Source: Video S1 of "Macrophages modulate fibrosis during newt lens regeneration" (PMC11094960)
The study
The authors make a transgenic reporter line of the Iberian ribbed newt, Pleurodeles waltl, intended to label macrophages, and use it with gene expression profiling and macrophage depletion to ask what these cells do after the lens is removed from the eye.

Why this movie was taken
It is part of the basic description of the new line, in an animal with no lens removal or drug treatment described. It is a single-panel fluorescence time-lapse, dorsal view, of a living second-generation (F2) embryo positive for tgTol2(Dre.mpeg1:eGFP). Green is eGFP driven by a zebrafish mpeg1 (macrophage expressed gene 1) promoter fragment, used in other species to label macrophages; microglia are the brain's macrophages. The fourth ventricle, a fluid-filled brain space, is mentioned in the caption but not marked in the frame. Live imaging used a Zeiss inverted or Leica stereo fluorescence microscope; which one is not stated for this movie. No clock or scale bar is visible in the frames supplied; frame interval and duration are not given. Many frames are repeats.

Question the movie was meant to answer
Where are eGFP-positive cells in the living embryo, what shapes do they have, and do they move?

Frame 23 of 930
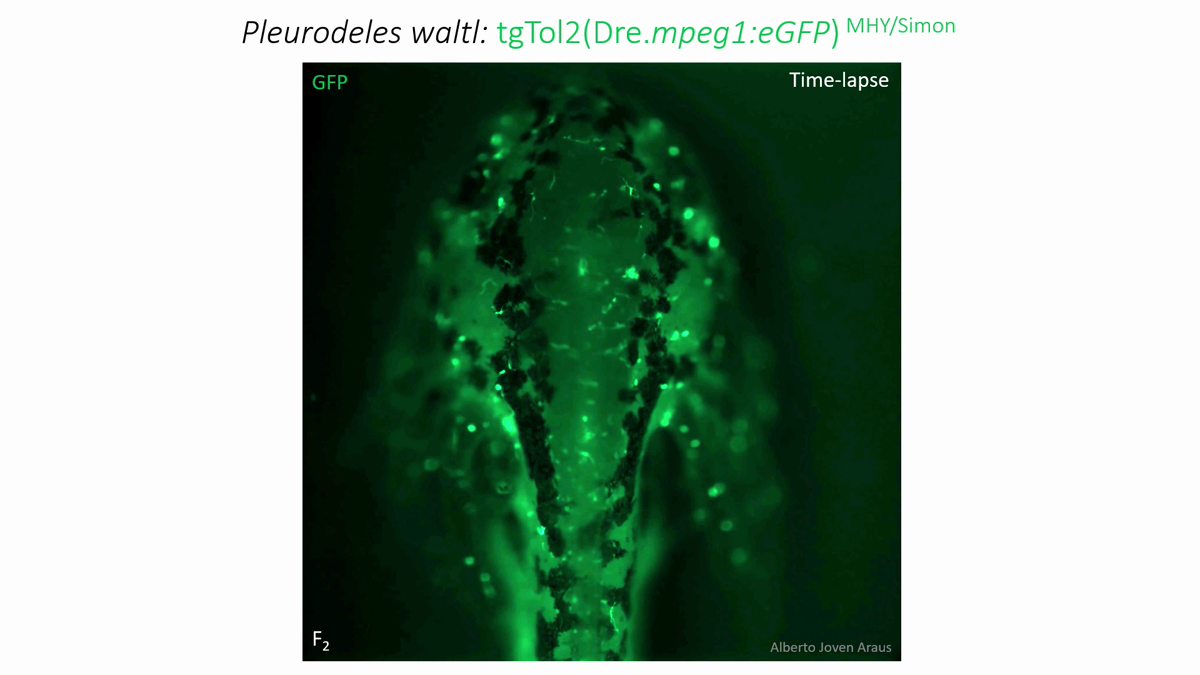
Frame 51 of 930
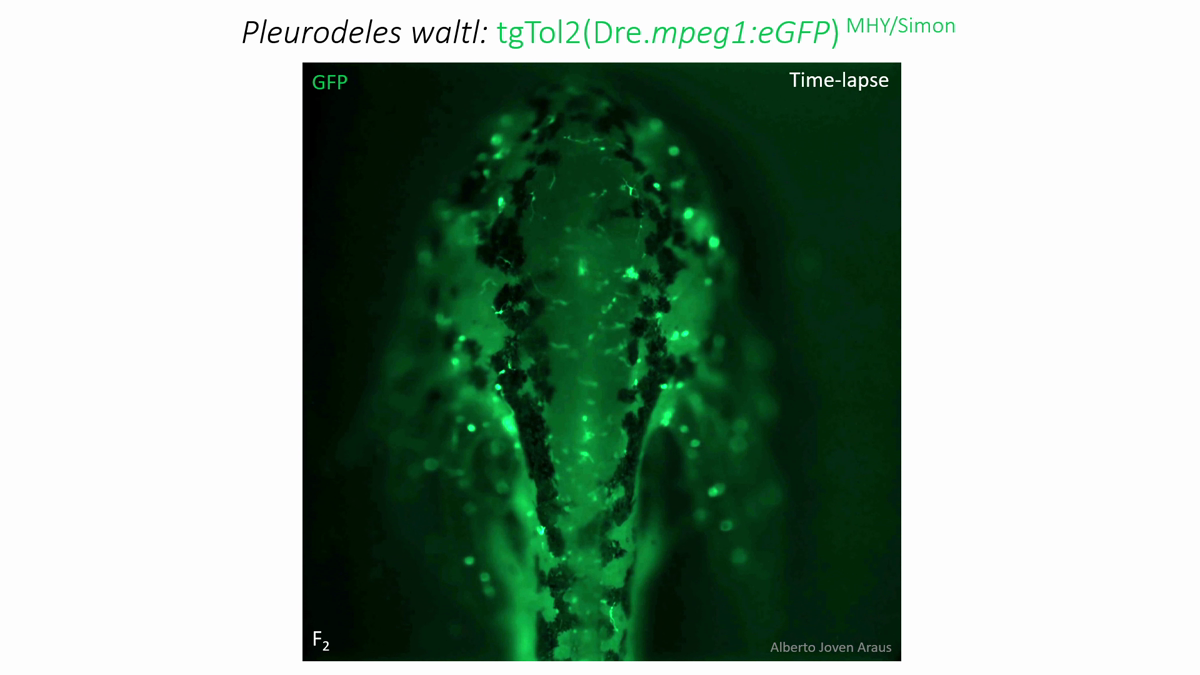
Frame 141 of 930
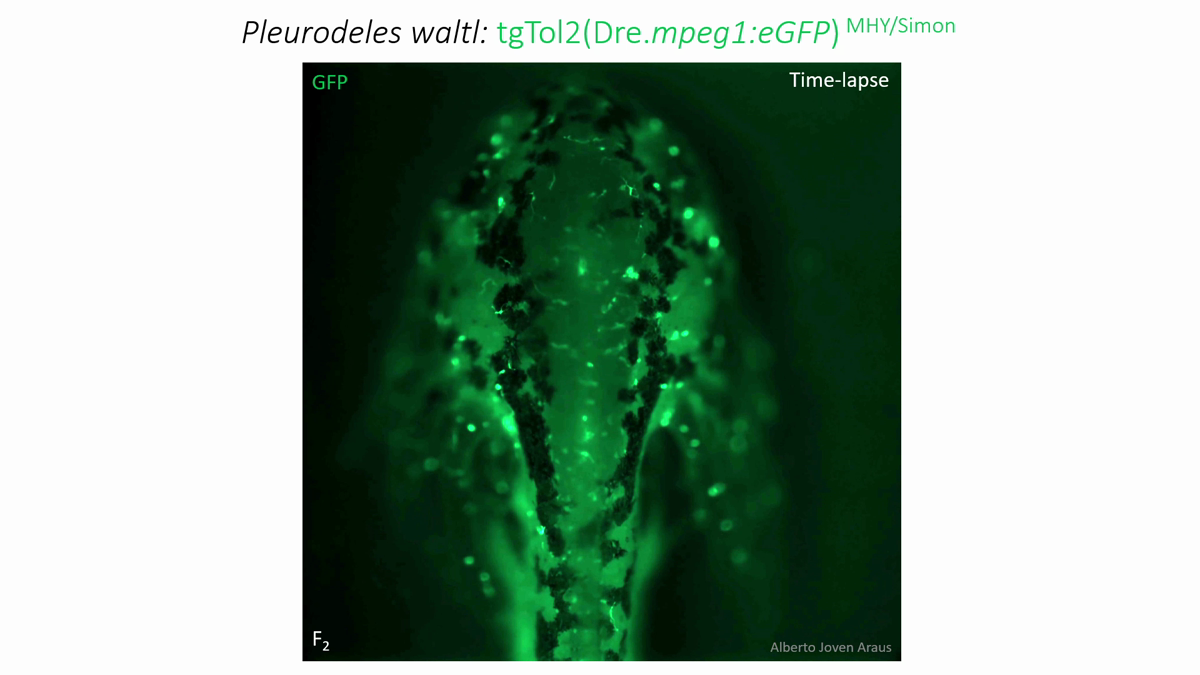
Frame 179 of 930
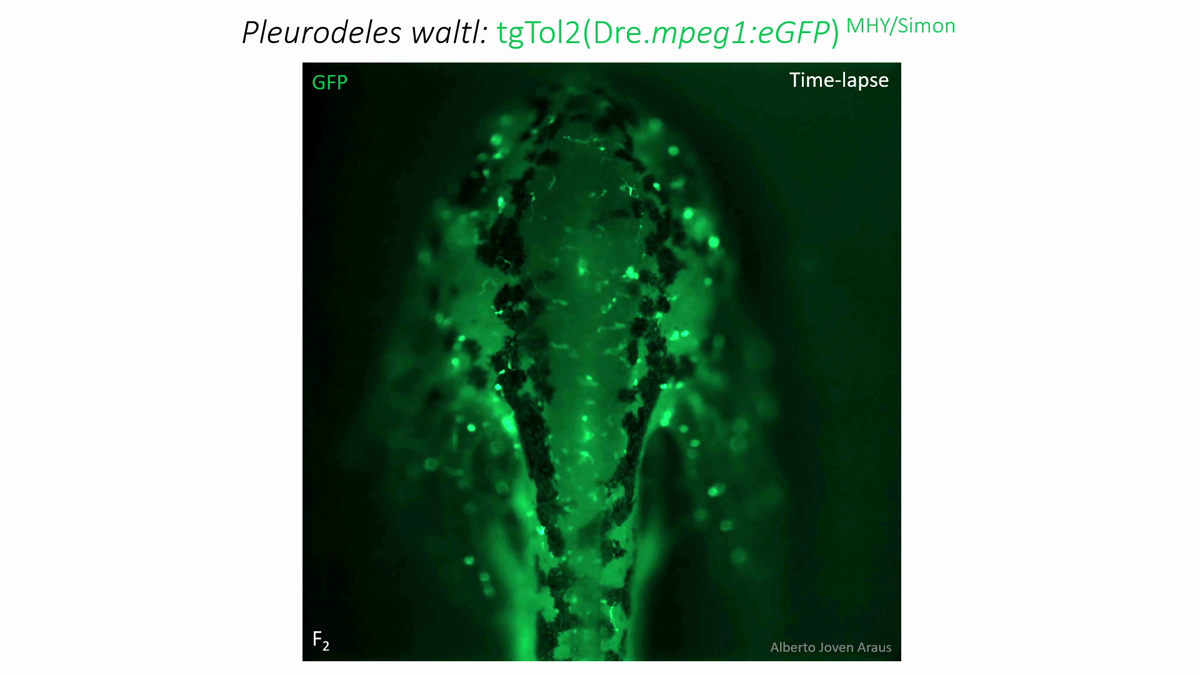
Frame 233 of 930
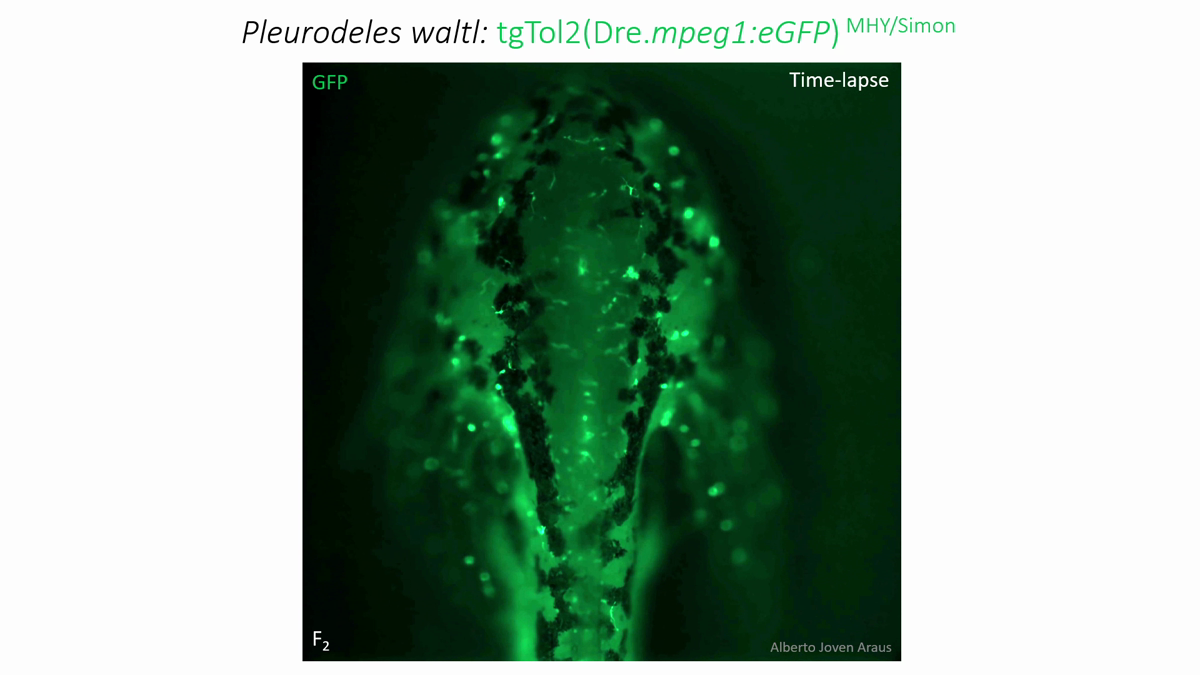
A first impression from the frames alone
One mpeg1:eGFP cell makes a long out-and-back excursion while nearly every other positive cell stays put. The frames show one compact cell leaving a crosswise neighbour, gliding tailward to the hindbrain cluster and pausing there. It then returns headward past its start and turns twice more. Pigment bands and other positive cells hold still, so this is not embryo drift. One mobile cell among dozens of residents suggests either a distinct free macrophage, such as a supra-ependymal or ventricular one, or a detached cell in fourth-ventricle fluid. The caption's mention of the fourth ventricle fits, but depth is not resolved. The path is clear; crawling versus carriage is inference and remains open.

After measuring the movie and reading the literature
One cell drifts along a newt embryo's hindbrain
In one newt embryo, one green macrophage-reporter cell moves out and back along the hindbrain midline while its neighbours stay put, most likely carried by brain fluid, as the authors' caption already says, though depth and cause were not tested.

What is not tested comes first: this movie has no depth, ventricular tracer, scale, clock or drug treatment, so the cause of the motion is inferred. The claim concerns 1 cell in 1 embryo.

The first reader saw something real. A compact eGFP+ spot starts beside a crosswise cell, glides tailward along the hindbrain midline, rests by the bright tailward cluster, returns headward past its start, then turns twice more. The kymograph is one unbroken line, and the spot was tracked in 465 of 465 kept frames over about 343 px, at about 0.3 px per frame outward and up to 1.9 px per frame on return. The embryo moves less than half a pixel. Of 242 resident signals, 2 shifted by more than 5 px between start and end. The last apparent stop is repeated frames.

Carriage is better supported than crawling. The path is smooth, and the cell's long axis follows its direction of travel no better than time-shifted controls do, swinging through large angles. At a rough scale from Fig 1A, the path is over a millimetre, about ten hours' crawl at a measured zebrafish macrophage speed, while neighbours barely change.

Some measurements go the other way. Between frames 770 and 860 the body lies nearer its path and looks tapered. A resident tip shifts about 7 px in some 30 frames, which argues against a very short recording. The spot is small, so the shape test is weak.

Faint debris, apparently outside the embryo, serves as a partial control: 29 of 29 tracks run tailward, 7 of them while the cell runs headward. That fits skin ciliary flow in Xenopus and makes an external particle or playback change unlikely.

In Xenopus, fourth-ventricle fluid runs forward dorsally and backward ventrally, at 12-33 um per second. A cell shifting between such streams would go out and back, but no such shift is seen here, and flow at stage 38-39 has no fixed direction. A dead cell or fragment would look the same.

The nearest known account is the source paper: its caption says border-associated macrophages float in cerebrospinal fluid in the fourth ventricle. Free-floating ventricular macrophages are also known in mouse. Fig 1 and the text of Additional file 2 add no track. What is left is one trajectory, its reversals, and the fact that I see only one clear floater. Videos S2 and S3 show none (0 of 2) but are weak tests. Observation confirmed; drift about 75%; already in the source paper; low interest.

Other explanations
A. Active crawling on the ventricle wall, about 15%. For: starts next to a neighbour, rests by a cluster, the 770-860 stretch, resident tip shift. Against: no overall alignment with travel, low jitter, distance against still residents. The alignment test has limited power: the spot is about 6x4.5 px.
B. Dead cell or macrophage fragment in the same fluid: included in the 75%; the movie cannot separate it from a living cell.
C. Autofluorescent debris outside the embryo, about 6%. For: debris passes outside. Against: 29 of 29 debris tracks run tailward while this spot rests and reverses. The dimming by a shadow at frame 549 shows only that something passed above it. No unlabelled control was available.
D. Different cells entering focus, about 4%. Against: gap-free kymograph, 465 of 465 frames.
E. Embryo drift, splice or playback change: not supported.

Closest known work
PMC11094960 (opened by passages, source): same movie; reports floating macrophages. Left over: the track, its reversals and the count of 1.
PMC3350447 (opened by passages): beads in Xenopus fourth ventricle, opposed dorsal and ventral flow; beads, not macrophages.
PMC7731788 (opened by passages): endogenous particles in Xenopus fourth ventricle, rotating flow fields, about 12-33 um/s; not identified as macrophages.
PMC7758622 (opened by passages): mouse intraventricular macrophages include free-floating ones; they enter from parenchyma in slices; no flow.
PMC7604347 (opened by passages): macrophage crawling speed benchmark, another organ and species.
PMC7616087 (opened by passages): head-to-tail ciliary flow over Xenopus skin.

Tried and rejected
Axis-velocity alignment as evidence for crawling: not supported overall; one stretch (770-860) leans toward it. Heartbeat clock: oscillations at 0.057 and 0.170 cycles/frame could be heartbeat or video resampling, so no time base claimed. Debris tracker printed nothing at first; rerun on right side only. A spectral script failed and was rerun. Video S2 resident change (median 2.9 px in 5 min) not used as a clock: that field differs in magnification and may move. S3's last frame matches its first (patch correlation 0.999), so that comparison is uninformative. Corrected from my first draft: crawling time is roughly 10 h at average speed, not days, and the shadow is weaker evidence than I stated; drift lowered from 80% to 75%.

